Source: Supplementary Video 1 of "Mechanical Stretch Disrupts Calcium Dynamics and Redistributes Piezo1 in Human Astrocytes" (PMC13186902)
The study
The authors grow astrocytes derived from human induced pluripotent stem cells (Sox9 and NFIB induction) as a flat monolayer on stretchable PDMS membranes in 96-well plates. They stretch the membrane rapidly to model traumatic brain injury, and examine calcium, mitochondrial membrane potential, the mechanosensitive channel Piezo1 and gene expression.

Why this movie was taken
It is cited where the authors describe the mature cultures (day 21 or later) used for the experiments, before any stretch is applied. The file carries no label or detailed caption, so the untreated, unstretched condition is inferred from the text. The cells are loaded with the calcium dye Calbryte 520 AM (green, brighter when calcium rises). Single panel, one confocal field, 277 frames; the methods give 1 frame per second, so about 4.6 min. No scale bar is shown and the scale is not stated.

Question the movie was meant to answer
How does the calcium signal in individual cells behave over time in a mature astrocyte culture, and where in the field does it change, if at all?

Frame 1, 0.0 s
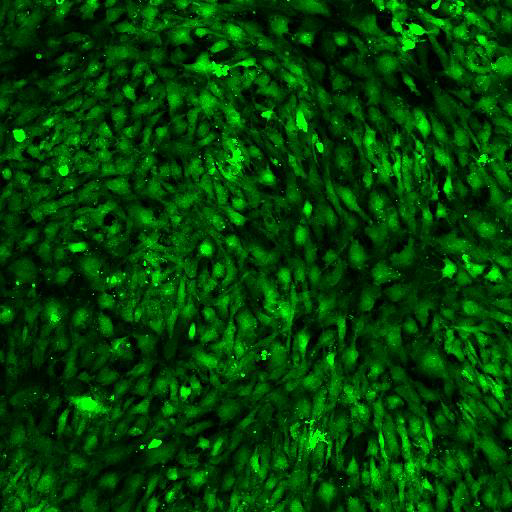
These human iPSC-derived astrocytes, driven to their fate by Sox9 and NFIB, form a confluent sheet, with spindle-shaped and broader polygonal cells packed into locally aligned, swirling streams. Esterases inside each cell trap Calbryte 520, so its fluorescence follows cytosolic calcium. Astrocytes generally hold that calcium near 100 nM by pumping it out and into the ER. ATP or glutamate receptors can trigger IP3-driven release from the ER, and Piezo1 can admit calcium when the membrane is stretched. In other astrocyte cultures, gap junctions and released ATP can carry such signals between neighbours. Here no stretch is thought to be applied, so the recording asks what the cells do on their own.

At this moment most cells show a low to moderate, graded signal, consistent with a largely resting sheet. Cell bodies outshine the thin processes, probably mostly because they are thicker and hold more dye. A scattered minority is much brighter: some are compact or rounded, some are stellate, and some form irregular clusters. These could be cells caught mid-transient, heavily loaded cells, or dying cells and debris with lasting high signal. One frame cannot separate these, because a single-wavelength dye reports calcium most reliably as change within the same cell; a transient should rise and fall, whereas uneven loading should persist.

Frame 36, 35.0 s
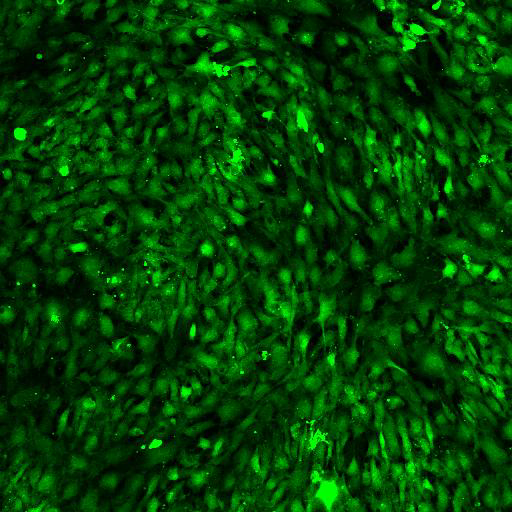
Individual astrocytes are firing calcium transients on their own while most of the sheet stays at rest. The brightest spread-out cell at the lower left was already mid-transient at the start; its Calbryte signal held to about 6 s, was falling by 12 s and was near its neighbours' level by 18 s. Such a fall fits ER uptake through SERCA and export across the plasma membrane. A cell at the bottom edge, only moderately bright before, rose between 23 and 29 s and remains high, its stellate outline now filled with signal. By 35 s a cell right of centre and its long process, and a separate thin process further down, have also brightened, more modestly.

These scattered onsets, with no spreading front, suggest cell-autonomous release, probably through IP3 receptors, rather than a propagating wave; local ATP remains possible. Most of the compact and clustered bright objects barely changed, which favours heavy loading or dying cells and debris over transients.

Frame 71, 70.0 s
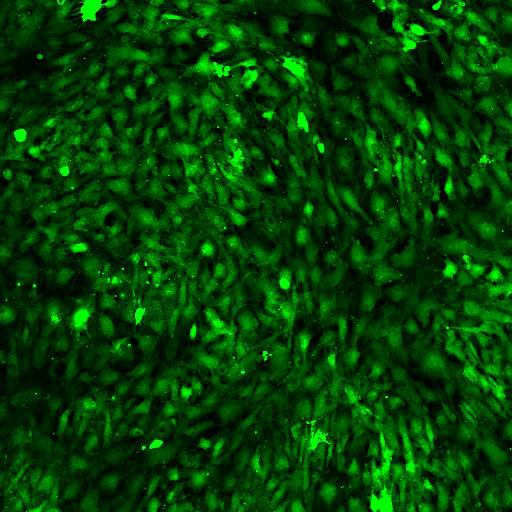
Astrocytes across the whole sheet now fire more often: new onsets rise from about one every three seconds before 35 s to about one a second, then about two a second after 58 s, and they begin in every part of the field. Most transients still clear within tens of seconds. The bottom-edge cell is dimming at 41 s and near baseline by 47 s, after roughly 20 s of raised calcium; the cell right of centre peaks around 39 s and is resting by 52 s. A spread cell near the left edge floods around 59 s and is still high at 70 s. A cell at the top edge jumps at 52 to 54 s and also stays high, so release or entry is probably outlasting clearance there.

One bright object is something else. Beside a resting cell body near the centre, a small round spot appears at 36 s, roughly doubles in diameter by 55 s and stays bright. Growth of a sphere suggests a membrane bleb or a rounding cell rather than a calcium transient; expanding blebs can hold high calcium in other cells [PMC7817837].

Some neighbours fire in succession: an elongated cell at lower right is bright by 58 s and the cell beside it at the bottom edge by 64 s, and near the right edge adjacent cells brighten as the first fades. IP3 through gap junctions or released ATP may recruit them, but with firing this frequent chance overlap is likely too. No wave crosses the sheet.

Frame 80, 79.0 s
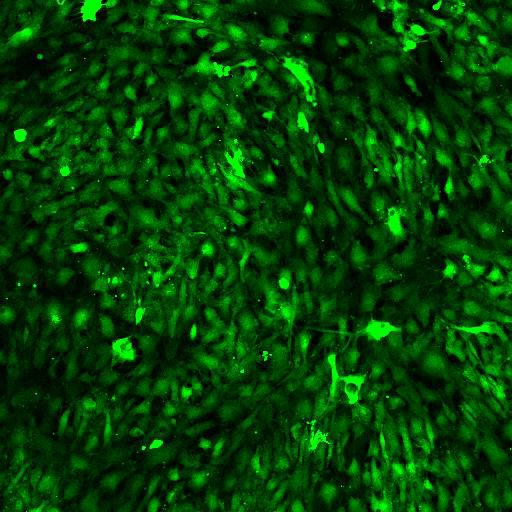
Spontaneous firing is at its highest rate so far, still about two new onsets a second, and it is spread over the entire sheet rather than gathered in one region. Onset times show no order across the field, so no front is passing. A shared change in excitability, perhaps from ATP in the medium, could raise the odds for every cell, though the movie does not show its cause.

Some astrocytes at lower right show calcium moving within single cells. One stellate cell lights its branched process by 75 to 76 s while its soma is still dim; the soma is bright by 78 s and very bright at 79 s. This order suggests release, or entry, began in the process and spread inward, probably by calcium-induced reopening of IP3 receptors on the ER. Just below it, a cell with a dark rounded centre rises at its lower end from about 70 s and fills its upper sides only at 75 to 77 s, again as if release travelled through it. The elongated cell beside it is bright by 77 s. That near-succession could mean local recruitment, yet a cell well above also starts by 76 s and another far to the left by 79 s, so coincidence is at least as likely.

Clearance continues elsewhere: the bright bottom-edge cell and the spread cell near the left edge fall toward their neighbours' level by 76 to 78 s, while the top-edge cell remains high.

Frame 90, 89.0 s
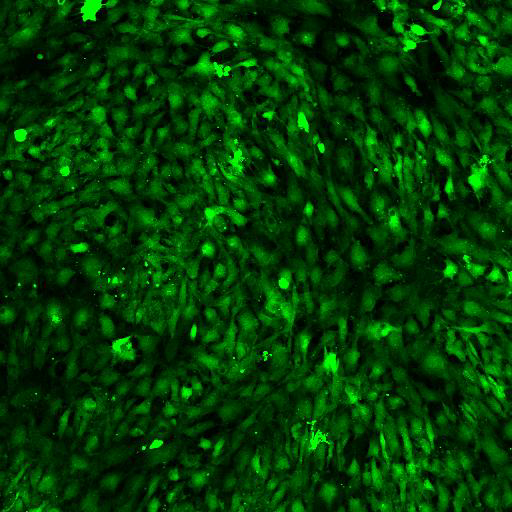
Clearance now outpaces new firing across the whole sheet: onsets drop to less than half their rate of the previous twenty seconds, and most cells raised at 79 s are on their way down. The stellate cell and its dark-centred neighbour stay bright to about 84 s and are falling at 89 s, the stellate soma by about half and the other cell now bright only at its lower end. Each has therefore held raised calcium for roughly 10 to 20 s. A long curved cell in the upper centre and a cell below it to the right decline over the same seconds. Because these cells are well apart and started within a few seconds of one another, the similar timing probably reflects similar SERCA and plasma-membrane clearance rather than a shared stop signal.

New onsets are scattered. An arched cell near the centre brightens by 83 to 84 s and is still partly raised at 89 s; a cell near the right edge becomes bright only at 89 s. In the upper centre, a thin process flares at 84 s and has lost half its rise within about four seconds, suggesting a brief local release that failed to spread. At lower left, a cell curving around a dark space, lit since 79 s, is fading. The top-edge cell stays high, now for over 35 s, so sustained entry or impaired clearance becomes likelier there.

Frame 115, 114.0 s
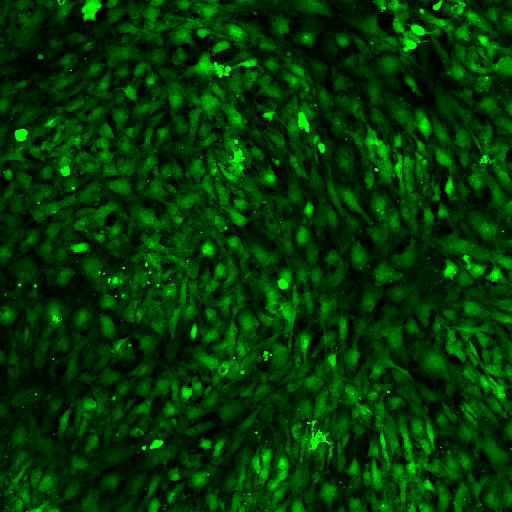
The sheet swings further toward rest: the transients running at 89 s clear, and progressively fewer new ones replace them. The right-edge astrocyte becomes brightest around 93 s, holds through 97 s and is only slightly raised by 102 s. The spiky cell below centre and the cell at lower left fade over the same seconds, and the arched central cell is close to rest by 98 s. An upper-left cell jumps at about 91 s, decays more slowly from its peak and is still partly raised at 102 s. Cells therefore differ in how they clear calcium or how long they keep releasing it.

Three aligned cells at the bottom edge then fire in order: a middle one by about 101 s, one on its left near 108 s and one on its right near 112 s, as the first weakens. Spread outward from the middle cell fits local recruitment through gap junctions or ATP, though three onsets could also coincide. At 114 s, aligned cells right of the upper centre brighten modestly, and the thin process at lower right that flashed at 35 s flashes again and fades within a few seconds, so that process is a repeated local release site.

The top-edge cell has begun to dim by 114 s after more than 60 s. Long-lasting release or calcium entry that can be ended now fits better than irreversible injury.

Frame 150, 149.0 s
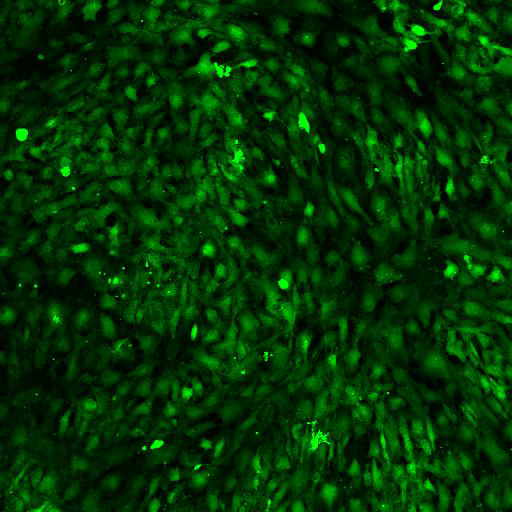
Firing is now sparse, near the low rate of the opening seconds, but the bottom-edge astrocyte that fired at about 27 s fires a second time. Its calcium jumps between 126 and 130 s, fills the same stellate outline, holds past 140 s and is falling to near rest by 149 s. Both transients last about 20 s at half height, so duration seems to be a property of this cell, set perhaps by its ER content, IP3 receptors and pumps. The gap of about 100 s shows that it recovers fully. The fast rise and the quiet sheet around it fit regenerative IP3-driven ER release within one cell.

Left of centre, a small cell is bright at 120 s, a spindle-shaped one nearby at 132 to 136 s, and an elongated one beside the first from 138 s. Gaps of several seconds could mean slow local recruitment, but unlinked firing fits equally well. A compact, persistently bright cell further up also flares at 124 to 128 s, so not every such object is inert debris.

The top-edge cell falls to half its height by about 118 to 120 s and nears rest only by about 140 s. Its calcium was raised for more than a minute and then recovered, so clearance there works and the signal was probably kept up by continued release or entry.

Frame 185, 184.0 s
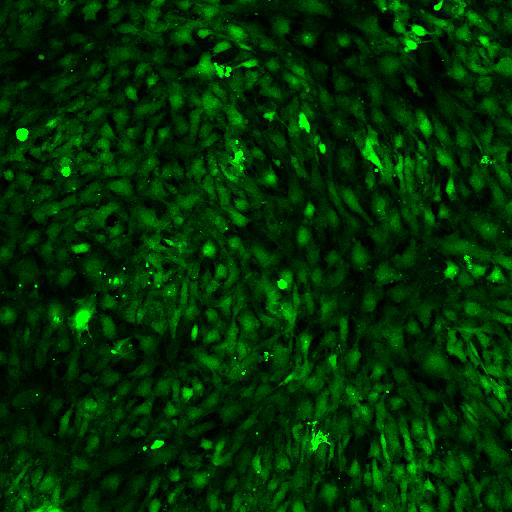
Astrocytes that fired earlier are firing again, each filling the same outline and lasting about as long as before. Just right of and below the centre, the cell that peaked at 39 s is barely raised at 155 s, near its maximum by 160 s, dimmer at 166 s and near rest by 178 s; at half height both events last 12 to 13 s. The spread cell near the left edge that fired around 59 to 77 s is quiet until 172 s and strongly raised at 178 and 184 s, its fine processes filled. A spindle-shaped cell below centre and a cell at the bottom edge also repeat after about two minutes. In cultured rodent astrocytes such spontaneous spikes come at irregular intervals, set by chance opening of IP3 receptors plus a recovery time [PMC2917103], which could apply here.

Coupling remains uncertain. A cell a short way below and to the right of the first one rises from 152 s and peaks modestly at about 158 s, just before the stronger transient, while the cells between them stay quiet. It may have helped trigger it, or the overlap may be chance; the strong event itself recruits no further neighbour.

Other onsets are scattered: an upper-left cell peaks around 164 s and rests by 178 s, one in the lower-left corner is raised from about 161 s, another at upper right lights by 178 s, and left of centre a small cell is bright around 172 to 178 s and a thin one above it at 184 s.

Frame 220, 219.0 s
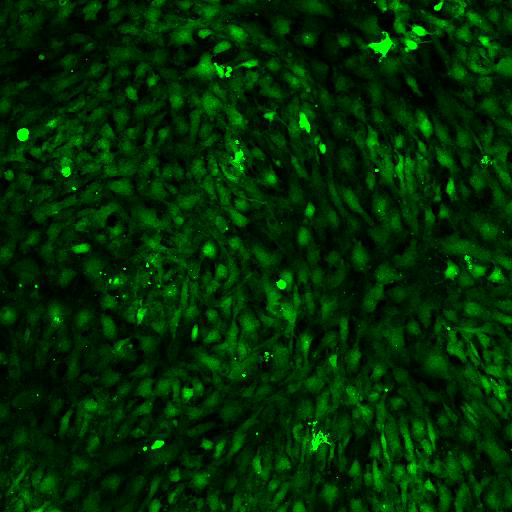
Single astrocytes keep firing in turn, far apart, and nearly all earlier transients clear before the interval ends. The spread cell near the left edge and the one at upper right hold high calcium to 190 s, fade by 196 s and are near rest by 202 s; the left-edge cell's transient lasts about 20 s at half height, just as its first one did. As they fade, a top-edge cell left of centre jumps at 192 to 194 s, then declines smoothly to near rest by 219 s, consistent with quick ER release and slower pumping.

Another upper-right cell, close to the top edge, rises more gradually: its body brightens from about 200 s, and its branches fill only at 212 to 219 s. Here the signal moves from soma to processes, opposite to the stellate cell at 76 to 78 s, so initiation sites differ between cells. Its persistently bright neighbours barely change, so they show no sign of triggering or joining it.

Left of centre, the small cell with thin processes that fired at about 70 s fires again, peaks around 207 to 213 s and is fading at 219 s; both events last about 15 s. Its neighbours stay quiet. Repeats in scattered cells, each keeping its own time course, fit cell-autonomous firing best in this stretch.

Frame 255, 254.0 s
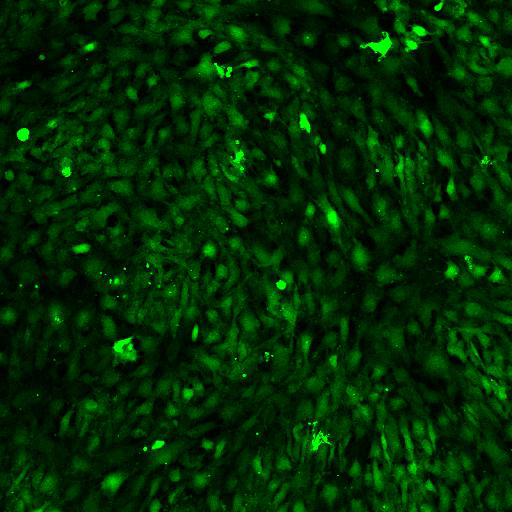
Astrocytes still fire mostly singly, but onsets become a little more frequent after about 240 s, and how long calcium stays high differs sharply between cells. A broad cell at lower left, beside a persistently bright compact one, rises slightly by 236 s, floods its body and tapering ends at about 240 s, dims by 248 s and is near rest at 254 s, consistent with a brief ER release that pumps soon clear. The upper-right cell remains bright throughout, with signal reaching further along its fine processes to about 225 s and then holding. Continued IP3 production or calcium entry probably sustains it, as may have happened in the earlier top-edge cell, which did recover.

At lower left, the cell curving around a dark space, which fired at about 79 to 94 s, is quiet until 244 s, jumps by 248 s and is still high at 254 s: another cell able to repeat once it has recovered. New onsets are widely separated: one upper-left cell by 244 s, then another at the far left, while a cell right of centre climbs slowly from about 246 s to its peak near 254 s, as if release sites were recruited one after another. A cell below and left of the broad one is also raised at 254 s; local recruitment is possible there, but the immediate surroundings stay quiet.

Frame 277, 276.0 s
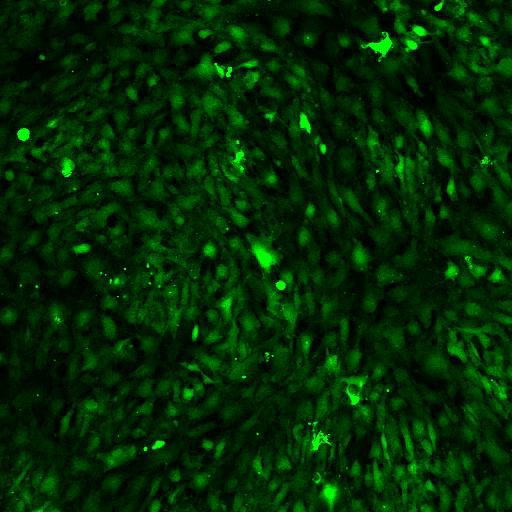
Activity is rising again as the recording ends: more cells are raised than at any time since the burst near 75 s, although most of the sheet is still at rest. The cell already raised right of centre is followed by its neighbour just below, which floods between 254 and 258 s, stays very bright past 264 s, then subsides to near rest by 276 s. That sequence fits local recruitment by IP3 or ATP, or chance, and it goes no further. The broad central cell jumps between 265 and 268 s, with quiet cells between, and is still high.

Several of the firing cells are repeaters. The bottom-edge cell fires for the third time, rising at about 261 s and fading at 276 s, after gaps of roughly 100 and 130 s. At lower right, the dark-centred cell fires for the second time, but in reverse order: its upper side brightens first, by 272 s, and its lower end floods by 274 s, whereas near 70 s the lower end led. Release can therefore start at different places in the same cell. The upper-right cell has stayed high for about 70 s, unresolved at the end, while the cells curving around the dark space and at lower left have cleared.

Overall, this presumed unstretched culture shows mostly single-cell transients that recur in the same cells, a firing rate that rises and falls over the whole sheet, occasional neighbour sequences and no travelling wave.

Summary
This iPSC-derived astrocyte sheet is mostly quiet, and individual cells spontaneously raise cytosolic calcium. Typical transients rise within a few seconds and last about 7 to 20 s at half height, with a median near 12 s. That fits regenerative ER release, probably through IP3 receptors, followed by SERCA and plasma-membrane pumping, although the movie does not test these routes.

Firing was sparse before 35 s, about one onset every three seconds. It rose over the whole sheet to about two a second at 58 to 80 s, fell back by 115 s, stayed low to about 240 s and rose again more modestly to the end. At least a dozen cells fired more than once, often about 90 to 140 s apart, each filling the same outline and keeping nearly the same duration. Prolonged signals also occurred: a top-edge cell was high from about 53 s, began fading by 114 s and was near rest by about 140 s; an upper-right cell was raised from about 202 s and still high at 276 s. Resting fluorescence fell by roughly a third, evenly and gradually, probably from bleaching or dye loss, so it need not mean falling calcium. The brightest cells reach the display ceiling, so their peaks cannot be compared.

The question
The movie clearly answers how calcium behaves in this field: most cells stay near rest, while scattered astrocytes fire mostly brief transients that return toward baseline, and many of those cells fire again. Active sites are spread across the sheet, including during the burst at 58 to 80 s, when onset times show no order across the field. No travelling wave is seen.

It only partly answers whether cells influence one another. Neighbour sequences occur, at the bottom edge at 101 to 112 s and right of centre at 250 to 258 s, but nearby onsets are no more frequent than if the same onset times were dealt out at random; a few true pairs would escape that test. The movie gives no absolute calcium, and the unstretched condition is inferred.

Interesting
Repeaters keep their own time course. The bottom-edge cell fired at about 27, 128 and 261 s, for about 20 s in each of the two complete events; the cell right of centre at 37 and 158 s for 12 to 13 s. Each cell's stores and pumps may set duration while chance and recovery set timing, as reported for spontaneous astrocyte spikes [PMC2917103]. Confident in the repeats, less so in cause. Record for 30 minutes, test interval statistics and slow SERCA partially.

The firing rate swings over the whole sheet without a front. Shared ATP, temperature or medium change are possible; confident in the burst, unsure of cause. Repeat in several wells with apyrase or gap-junction block.

A round body appears at 36 s beside a resting cell body near the centre, roughly doubles in diameter by 55 s and stays bright to the end. A bleb or rounding, injured cell fits better than a transient; moderately confident. Add a viability dye and track the membrane.

Calcium can start in different places: a stellate cell's process lit by 75 to 76 s, before its soma at 78 s; an upper-right cell's soma led its branches at 200 to 219 s; and the dark-centred cell reversed its order between about 70 and 272 s. Fairly confident in the order, unsure of mechanism. Image faster with a membrane-targeted sensor, then compare IP3 receptor inhibition, calcium-free medium and Piezo1 block.

